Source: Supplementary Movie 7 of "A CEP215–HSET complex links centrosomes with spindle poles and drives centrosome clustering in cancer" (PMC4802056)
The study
The authors search for binding partners of CEP215, then use gene targeting in the chicken B cell line DT40 to disrupt HSET, a minus end-directed microtubule motor (kinesin-14), or part of CEP215, and examine what each does in mitosis.

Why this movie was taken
It is one of a set of live recordings of mitosis in wild-type and mutant DT40 cells. The cell here is an HSET knockout (both alleles disrupted, no HSET protein). It expresses GFP-EB3, a fluorescent protein that binds growing microtubule ends and so shows the microtubules of the spindle and those around the centrosomes. There is a single greyscale panel; DNA is not labelled. Cells sat on concanavalin A-coated glass at 40 °C and were imaged on a spinning-disc confocal, with z-steps of 1.5 µm. One frame every 5 min; the red clock (h:min:s) runs from 0 to 3 h. No scale bar is given.

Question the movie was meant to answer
How does a cell without HSET build its spindle and go through mitosis and division?

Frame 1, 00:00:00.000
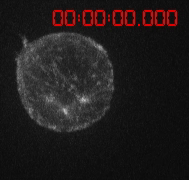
This DT40 B cell must build a bipolar spindle, normally from two centrosomes that nucleate microtubules while motors sort the filaments and focus their minus ends into poles. HSET, a kinesin-14, crosslinks microtubules and moves toward their minus ends. In other cells it helps focus poles and gathers surplus centrosomes into two clusters. CEP215 sits in the pericentriolar material, where it promotes microtubule nucleation and helps keep centrosomes attached to the poles. With HSET absent, the recording tests whether the cell can still form two cohesive poles, keep its centrosomes on them and divide. GFP-EB3 reports growing microtubule ends, so an active organising centre appears as a dense focus of signal.

The cell has not yet assembled a spindle and is probably in late G2 or prophase. It is rounded, although lymphoid cells are round in interphase too. Growing microtubules concentrate at three foci on one side of the cell, two strong and one weaker, while faint tracks run across the cytoplasm. The dimmer area beside them is probably the nucleus, but without a DNA label its envelope cannot be judged. Three foci could mean an extra centrosome, fragmented pericentriolar material or an acentrosomal microtubule cluster; without a centriole marker, EB3 cannot distinguish these.

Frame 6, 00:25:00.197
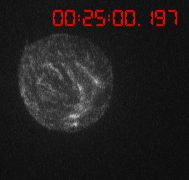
The cell has gone from separate, wandering asters to building a spindle, and the switch came in the last five minutes. For the first 20 minutes, about three EB3 foci kept changing position and brightness, some lying near the cortex. Their persistence makes a one-frame microtubule cluster less likely, though centrosome number is still unproven. Growing microtubules now form long, roughly aligned bundles through the region that had been dim. The nuclear envelope has therefore probably broken down, letting microtubules reach the chromosomes; the dark lanes between bundles may be chromatin.

The bundles do not meet at two points. Some bend toward paired foci near one side of the cell, another ends at its own bright spot, and the opposite ends stay spread apart. Bundling clearly does not require HSET, so other crosslinkers probably provide it. Poor pole focusing fits loss of a minus end-directed crosslinker, but normal early prometaphase spindles can also look loose, so whether the poles later gather is the real test.

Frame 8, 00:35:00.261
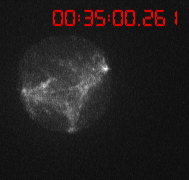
The cell has organised its microtubules into a three-armed spindle, with each arm tapering toward its own EB3 focus at the cortex. The foci had already spread around the cell edge by 30 minutes, while the bundles between them were still disordered. The arms sharpened over the next five minutes as EB3 signal in the surrounding cytoplasm fell, so microtubule growth is now concentrated in the spindle.

The arms narrow toward their poles, so other factors, probably dynein with NuMA, can focus minus ends without HSET. This weakens my earlier reading of poor focusing, which was probably mostly early prometaphase disorder. What fails here is gathering the foci into two poles. Outward pushing by Eg5 and cortical dynein pulling on astral microtubules could hold them apart, unopposed by HSET. Whether the third pole is an extra centrosome or a fragment remains unknown. A bright streak ending inside the spindle near one pole may be a kinetochore fibre or another small focus.

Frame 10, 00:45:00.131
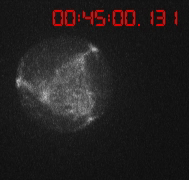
The cell's centrosomal foci are separating from the spindle they helped shape. By 40 minutes a gap had opened between the spindle body and at least two of the cortical foci, and now all three sit beyond its corners. Two are joined to it only by narrow microtubule bundles, and the third, beside the broad, blunt corner, has little visible connection. Links lying out of focus could be missed, but the separation persists over two frames.

The spindle body has meanwhile filled in as a roughly triangular microtubule mass, so it can hold together without tightly attached centrosomes. Chromatin- and augmin-driven microtubule growth, with dynein–NuMA focusing, probably sustains it. In a companion wild-type recording the two foci stay at the spindle tips, so separation is not simply how these cells look at this stage. Dynein at the cortex may be pulling the foci outward on astral microtubules, and loss of an HSET–CEP215 link at the pole would leave them poorly anchored, but neither force nor linker is labelled here. My last note was too narrow: centrosome attachment is failing, as well as gathering into two poles.

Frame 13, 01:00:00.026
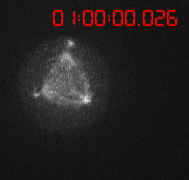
The cell is holding a compact three-pole spindle, and its centrosomal foci are being partly drawn back rather than steadily lost. The left-hand focus has moved inward from the cortex to sit just outside its corner. The lower right focus, still separate at 50 minutes, now seems to coincide with the brightest corner, though overlap in depth could mimic this. The top focus lost its visible link at 50 minutes, had a clear bundle at 55, and is again offset by a small gap. My last note made detachment sound one-way; attachment looks weak but reversible. Dynein–NuMA could reel foci in along microtubules, while without HSET the links probably slip.

The corners have sharpened even where a focus stands apart, supporting centrosome-independent focusing of minus ends. The foci have not clustered into two poles, and no anaphase is visible about 35 minutes after spindle assembly began. Unattached kinetochores may be keeping the checkpoint active, but chromosomes are unlabelled.

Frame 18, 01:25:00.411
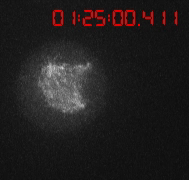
The cell is still remodelling its spindle about an hour after assembly began, without settling on two poles or showing anaphase. By 1:05 the top and left foci had rejoined their corners, supporting weak but reversible attachment. As they did so, a small microtubule tuft appeared on the previously smooth right flank. It persisted and extended, and by 1:25 it forms a distinct arm, with a concave edge between it and the lower right pole. The former top pole shifted leftward, sent a thin bundle toward the cortex, then lost its sharp focus, while the left corner became rounded.

The three-pole layout I described as being held is therefore unstable. The new arm could be an acentrosomal pole gathered by dynein–NuMA, or a centrosome-bearing pole brought into view as the spindle turned. Without HSET crosslinking, minus ends probably regroup easily but merge poorly into two poles. Persistent attachment errors may be delaying anaphase, though neither chromosomes nor checkpoint activity is labelled.

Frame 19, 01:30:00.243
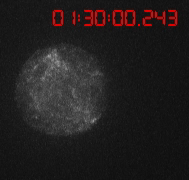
The cell has probably entered anaphase, about 65 minutes after spindle assembly began. In one interval the compact spindle has opened up: the upper pole and the lower right pole have moved apart to about one and a half times their previous separation, each now near the cortex. The right arm's tip, which already lay near the cortex, has moved out only slightly and is now a faint tuft at the cell edge, while no distinct focus marks the former left corner. The dense microtubule mass has thinned, and EB3 signal has risen through the cytoplasm, outlining the whole round cell.

This is what falling Cdk1 activity would produce, as astral microtubules lengthen and cortical dynein pulls poles outward. A companion wild-type cell shows the same loss of spindle density and filling of the cytoplasm just before it furrows. The checkpoint has therefore probably been satisfied or overridden without stable bipolarity. Clear outward movement is seen at only two poles, so whether this anaphase is bipolar or multipolar cannot yet be judged. HSET is evidently not needed for this spread. Spindle collapse, slippage or a focus shift could look similar; without labelled DNA or a furrow, chromosome segregation is unproven.

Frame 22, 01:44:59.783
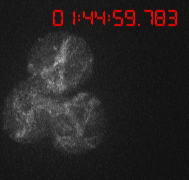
The cell is dividing three ways, which makes multipolar anaphase much more likely than the spindle collapse or mitotic slippage I left open. By 1:35 it had lost its round shape and bulged on the lower left. By 1:40 it was elongated and indented near its upper end, and five minutes later there are three lobes of roughly similar size. A deep cleft separates the upper lobe from the lower right one, while a broad microtubule-rich bridge still joins the two lower lobes.

The lobes do not map simply onto the three sites seen at 1:30. The upper and lower right lobes lie where those poles had moved, but the third grew on the side of the former left corner, and the cleft cut in near the right arm's faint tuft. The third lobe was therefore probably organised by a pole that was out of focus, unless the cell turned between frames. Each pair of separating poles probably set up its own midzone, where centralspindlin and Ect2 activate RhoA to drive furrowing. HSET is evidently not required for ingression.

EB3 signal, diffuse at 1:35, is now organised into bundles within each lobe, as expected when interphase-like arrays re-form; the dim areas may be nuclei. Chromosomes were probably shared unequally, but DNA is unlabelled. Abscission is unproven, and furrows could still regress.

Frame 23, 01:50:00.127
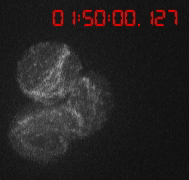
The three daughter lobes are still dividing, with no sign of furrow regression in this interval, and they have shifted around one another. The upper lobe has rounded up and moved leftward, the right lobe has moved up beside it, and the lower left lobe has shifted downward and elongated. This looks like the trio turning partly as a unit, probably through cortical contraction and weak grip on the glass. A dark gap now separates the upper lobe from the lower one where faint signal had linked them, suggesting further ingression, although the turn could also expose an existing cleft. The upper and right lobes now touch or overlap, and the two lower lobes remain broadly continuous, so complete separation is unproven.

EB3-marked growth has become more orderly. In the upper lobe a bundle runs from the cortex and fans toward the opposite side, while arcs curve around a dim area in the lower one. Re-forming nuclei probably exclude microtubules there, as expected at mitotic exit.

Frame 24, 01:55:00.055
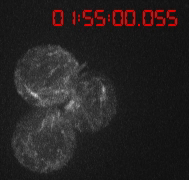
The three daughters are becoming more distinct, and the furrow between the two lower ones has probably advanced. The lower left lobe, elongated and broadly continuous with its right-hand neighbour five minutes ago, is now nearly round, with a clearer notch between them. Overlap near the centre still hides whether cytoplasm is shared, so abscission remains unproven.

A short, dense EB3 bar has appeared where the three daughters meet, and several bundles in the lower cell run toward this junction. Constriction probably packed midzone microtubules into a midbody-like bridge, although a centrosome at the edge of one daughter would look similar. If it is a bridge, bundling there does not require HSET.

The upper daughter's broad fan has given way to finer tracks, a rim of EB3 signal and one bright cortical streak, while the right daughter has a streak near its outer side. These are probably interphase arrays being rearranged around centrosomes or local bundles. The upper daughter also shows a thin EB3-positive spike beside its neighbour, perhaps microtubules within a small protrusion.

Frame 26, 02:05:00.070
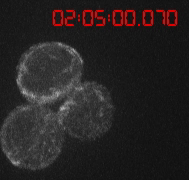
The three daughters are settling into separate interphase cells. In the upper one, growing microtubules that crossed the interior now form a nearly complete shell beneath the cortex around a large dim centre, already emerging at 2:00. A re-formed nucleus probably fills that space, since B cells have little cytoplasm, although its DNA content is unknown. The lower daughter shows a fainter rim and a bright cortical patch far from the junction, perhaps its centrosome.

The right daughter has rounded up, and no furrow has regressed about 20 minutes after three lobes appeared. The dense EB3 bar lies in this daughter, fanning into it at 2:00, when a smaller patch faced it across the junction in the lower daughter, and now curving along its inner edge; the lower daughter's patch has gone. In companion recordings of a wild-type cell and another HSET-null cell, dense EB3 patches also flank the new junction in the two sisters, and in the HSET-null cell one side can outlast the other. The bar therefore probably marks growing microtubules beside an intercellular bridge, although a centrosome that has moved toward the junction would look similar. Contacts still hide any thin bridges, so abscission is unproven.

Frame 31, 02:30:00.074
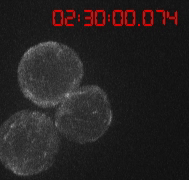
The three daughters have stayed separate and moved further into interphase, with no furrow regressing about 45 minutes after three lobes appeared. Since 2:20 a dark gap has separated the upper and lower daughters, so a broad cytoplasmic connection there is unlikely, although a thin bridge could escape detection and the right daughter still presses against the upper one.

The right daughter has caught up with its sister. Its dense EB3 bar had shrunk to a small patch on its inner edge by 2:15, when a peripheral shell already surrounded a dim interior. Loss of the bar fits bridge microtubules being dismantled as cytokinesis ends, or a centrosomal array dispersing; EB3 alone does not separate these. The lower daughter's tracks keep rearranging, with a less distinct shell.

In the upper daughter, a thin curved line divided the dim centre at 2:20 and was gone by 2:25. It was probably microtubules lying over the nucleus or in a groove between lobes. A lobed or fragmented nucleus would fit unequal segregation, but unlabelled DNA leaves that open.

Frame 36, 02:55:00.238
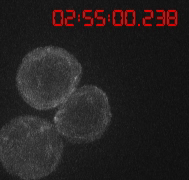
The three daughters remain separate interphase-like cells about 70 minutes after the lobes appeared. No furrow has regressed, so one HSET-null cell has become three lasting bodies. Whether any thin bridges persist is still hidden where the right daughter touches its neighbours.

The upper and right daughters keep their peripheral EB3 shells around dim centres, as expected if a large nucleus confines microtubule growth to a thin layer of cytoplasm. Short streaks come and go over the upper dim centre, which favours microtubules passing across the nucleus over a fixed groove, so my lobed-nucleus suggestion gains no support.

The lower daughter behaves differently. Its faint shell has largely evened out since 2:30, although it still shows at times. Bundles fanned from its junction-facing edge at 2:40, and one crossed its middle at 2:50 before dispersing. An EB3 focus keeps reappearing near that edge, again at 2:55, so this daughter may have a centrosome there that drifts through focus. The weak shell could mean that it is sectioned above or below its nucleus, or that it inherited little chromatin. Brief cortical foci in the other two daughters could also be centrosomes, so centrosome inheritance stays unresolved.

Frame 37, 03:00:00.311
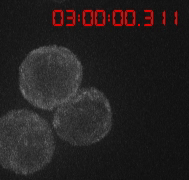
The three daughters end the recording as separate, rounded, interphase-like cells. The lower daughter has drifted away from the right one, and a narrow dark gap now runs along most of their former contact. A broad cytoplasmic connection there is therefore unlikely, although a thin bridge could be missed. The upper and right daughters still press together, so abscission between them stays unproven.

The lower daughter's cortical EB3 patches, including the recurring one near its junction-facing edge, are not visible now, leaving a faint rim and scattered short tracks. One frame cannot tell whether a centrosomal array has dispersed or moved out of focus. The other two keep their peripheral shells.

Over the whole recording, this HSET-null cell bundled microtubules, focused poles, entered probable anaphase and furrowed, but did not gather its foci into two poles or hold them firmly on the spindle. HSET probably supports that clustering and anchoring. A companion wild-type cell kept two foci at its spindle tips and divided in two, but it did not begin with extra foci. Single cells without a centriole marker or DNA label cannot establish cause, centrosome number or chromosome shares.

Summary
A dividing cell sorts microtubules into a spindle, focuses their minus ends into poles and keeps its centrosomes on those poles. This HSET-null cell began with about three EB3 foci (0:00), which wandered until it began spindle assembly, probably at nuclear envelope breakdown, by 0:25. By 0:35 it had three focused arms. From 0:40 the foci separated from the spindle body, then were partly drawn back by 1:05, while a further arm grew from one flank until 1:25. Dynein–NuMA probably focused the corners without HSET, and cortical dynein may have pulled the foci outward. At 1:30 two poles spread clearly and cytoplasmic EB3 signal rose, marking probable anaphase about 65 minutes after assembly began. The cell elongated and furrowed into three lobes by 1:45. Dense EB3 near the new junction (1:55–2:10) probably marked bridge microtubules or a centrosome. The daughters then rounded up, and peripheral EB3 shells appeared in the upper one by 2:05 and the right one by 2:15. They remained three bodies at 3:00, with no furrow regression.

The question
The movie answers this partly. It shows clearly how this HSET-null cell proceeds: microtubules bundle and poles focus (0:25–0:35), but the foci neither gather into two poles nor stay firmly attached (0:40–1:25). The cell still leaves mitosis (1:30) and furrows three ways (1:45 onward). HSET is therefore dispensable here for spindle assembly, pole focusing and furrow ingression. In companion recordings, a wild-type cell keeps two foci at its spindle tips and goes from spindle to probable anaphase in about 15 minutes, while another HSET-null cell also loses foci from its spindle and takes about 55 minutes. This fits a role in anchoring centrosomes and in timely mitosis, but a few single cells without a rescued counterpart cannot prove it. Centrosome identity, chromosome segregation and final abscission are also unresolved, and 5-minute intervals hide the fast steps.

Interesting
First, about three foci existed before the spindle formed (0:00–0:20). Two companion HSET-null cells divided in two, so HSET loss alone need not make three poles. The third pole here may stem from an extra or fragmented centrosome that HSET would normally cluster. Confidence is moderate; centrin and γ-tubulin markers, imaged from G2 in wild-type, null and rescued cells, would test it.

Second, the foci separated from the spindle and then returned (0:40–1:05), suggesting weak, reversible attachment. I am fairly confident of the separation but less of its mechanism. Fast three-dimensional imaging of centrosomes and microtubules, with acute dynein inhibition, could distinguish cortical pulling from slipping links.

Third, an arm appeared late on the flank (1:05–1:25), yet no lobe grew there: the third lobe formed on the opposite side, and a cleft cut in near the arm (1:35–1:45). The arm could be an acentrosomal pole, a centrosome turned into view, or a centrosome that split during the long mitosis. In human RPE1 cells, mitotic delay promotes centriole disengagement and PCM fragmentation, and HSET holds disengaged centrioles together (PMC5474744). Confidence is low, and the cell may have turned between frames; centrin with labelled DNA would distinguish these, and would show whether the lower daughter, whose EB3 shell is weak, inherited less chromatin.

